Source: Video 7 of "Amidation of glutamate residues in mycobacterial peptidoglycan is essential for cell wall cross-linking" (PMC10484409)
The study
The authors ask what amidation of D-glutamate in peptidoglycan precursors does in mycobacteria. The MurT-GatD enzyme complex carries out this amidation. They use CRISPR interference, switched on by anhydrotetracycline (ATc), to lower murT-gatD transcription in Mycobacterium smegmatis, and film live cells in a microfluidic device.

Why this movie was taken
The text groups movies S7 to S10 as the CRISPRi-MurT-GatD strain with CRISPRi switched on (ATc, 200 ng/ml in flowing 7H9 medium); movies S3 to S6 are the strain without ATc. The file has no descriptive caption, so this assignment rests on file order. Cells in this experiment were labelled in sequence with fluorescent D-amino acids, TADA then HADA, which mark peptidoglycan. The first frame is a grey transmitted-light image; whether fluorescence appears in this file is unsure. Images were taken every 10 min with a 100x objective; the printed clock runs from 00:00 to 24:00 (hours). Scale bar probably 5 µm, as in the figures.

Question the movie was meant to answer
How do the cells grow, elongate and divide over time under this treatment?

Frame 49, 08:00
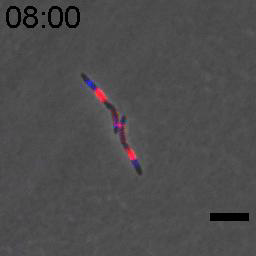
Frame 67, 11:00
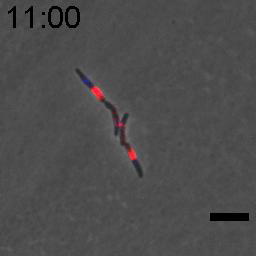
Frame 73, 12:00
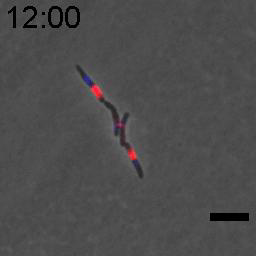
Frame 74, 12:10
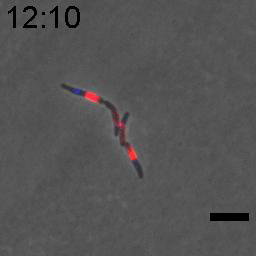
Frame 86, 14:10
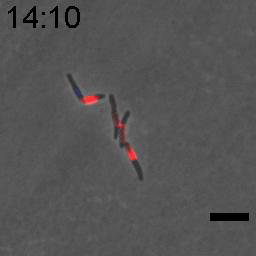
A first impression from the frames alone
Three separation or folding sites all lie at the edge of TADA-labelled wall. The bend-side sister separates within about half a micrometre of the inner edge of its TADA zone (12:10-12:20). About 20 minutes later the outer daughter folds at the outer edge of the same zone. The kinked sister steps and later parts just inside its own TADA zone, with the kink already hinted at around 06:50. The TADA-bearing piece is thus isolated on both sides. Possible causes are that the TADA boundary marks a mechanical junction between older and newer subpolar wall, that the pulse or medium switch left a weak seam, that light absorbed by dense label weakened the wall, or coincidence because two of these sites are near mid-cell. It matters because the labelling could bias where mycobacteria break.

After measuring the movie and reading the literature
Cell breaks near dye bands are probably ordinary
In this movie bacteria come apart and fold near a dyed stretch of wall, but untreated cells in two sister movies divide in similar places, so ordinary growth and division probably explain it, although no undyed cells were filmed to rule out an effect of the dye.

First, what could not be tested: whether dye or the label edge causes the breaks. That needs undyed, dark or shifted-pulse cells; none exist among these movies. No blinded scoring against random sites was done either.

The events are real. The bend-side sister is joined at 12:10 and parted at 12:20; its outer daughter is straight at 12:30 and folded at 12:40, closing from 138 to 46 degrees. The other sister steps and later shows two overlapping ends. But only 1 of 3 sites, the fold, lies at a TADA edge (within 0.26 um). The other two lie 0.8-1.2 um and 0.6-0.9 um inside the band.

All 3 sites are close to mid-cell, 0.51-0.57 of length. A pulse marks the old pole, and growth then carries the mark inward, so later divisions should fall just inside and then near the outer edge of it. This is inference; Figure 3C draws displaced bands. In untreated movies 3 and 4, 4 of 4 second-generation sites lie 0.26-1.04 um inside the band and 2 of 2 third-generation sites 0.06 and 0.78 um beyond it. Proximity therefore does not need MurT-GatD depletion.

Several measurements go against my reading. Four of 9 sites, all controls, are off mid-cell (0.41-0.66). Six of 9 are nearer the midpoint than the nearest edge, one by only 0.02 um. Among the six inner sites, offset from the label varies less (SD about 0.33 um) than offset from the midpoint (about 0.67 um). Unequal growth after site choice could give this, but so could a seam. The fold adds no visible wall at its apex for 11 h and follows the first parting by 20 min, so it may be buckling, not division.

By eye, movie 9 has one band with no evident break at its edges, in a nearly arrested cell. Movies 8 and 10 are mixed: a bend or step also lies near a TADA edge in each. My earlier statement that all three were negative was too strong.

The nearest opened paper, PMC3438161, reports mid-cell septation with unequal polar growth; PMC6978421 reports siblings snapping apart. Figure 3F shows this lineage and its fold without comment.

I put ordinary division geometry at about 75% for these nine sites in three movies. A contribution from a label-edge seam remains possible, and nothing new is established.

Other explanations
(a) Junction of older and newer wall is a weak seam, about 12%. For: the fold and 1 control site (2 of 9) lie within 0.2 um of an outer edge; offset from the inner edge is less variable than from mid-cell. Against: 6 of 6 inner sites lie 0.26-1.20 um inside unlabelled or weakly labelled wall; 1 clear counter-example, movie 9 upper cell, in a nearly arrested cell, so weak.
(b) Dye light damage or medium switch, about 5%. Against: labelled ATc-free cells go on multiplying; both arms of the fold elongate, 3.36 to 5.28 and 2.95 to 3.59 um. Not excluded: no undyed or dark control.
(c) An inherited surface trough sets the site, near the label by chance, about 8%; not resolvable here.
(d) For the fold alone, buckling of an undivided rod, about 20%. For: no new wall at apex, the piece had just swung, and it follows the first parting by only 20 min against roughly 3 h between generations in movie 3. Against: the angle closes to 46 deg near mid-cell while the arms grow.

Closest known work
Nearest opened: PMC3438161 (passages): M. smegmatis septum placed accurately at mid-cell, unequal daughters from unequal polar growth after site selection. Same geometry; it has no pulse bands or MurT-GatD depletion. PMC6978421 (passages): pulse-chase and AFM marks for pole growth; siblings may look undivided and then snap apart; describes wave-troughs. It was not seen to score label edges. Abstract only: PMC4999543, mechanically driven separation in Actinobacteria; PMC6191288, D-amino acid probe fate. What is left as new: only the untested question whether label edges attract separation; nothing established here.

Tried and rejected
Splice artefact at the events: not supported. ATc as a necessary cause of proximity: rejected in 6 of 6 scored control sites. Withdrawn from my first report: that label edges in all of movies 8-10 stay unbroken; only movie 9 upper cell is a clean example. Also withdrawn: that the controls rule out a role for the label; they carry it too. Strict mid-cell rule: fails in 4 of 9 sites. Could not be run: undyed, dark or shifted-pulse controls, septal marker, AFM. Not done: blinded scoring, all lineages, random-site null, movies 5 and 6.

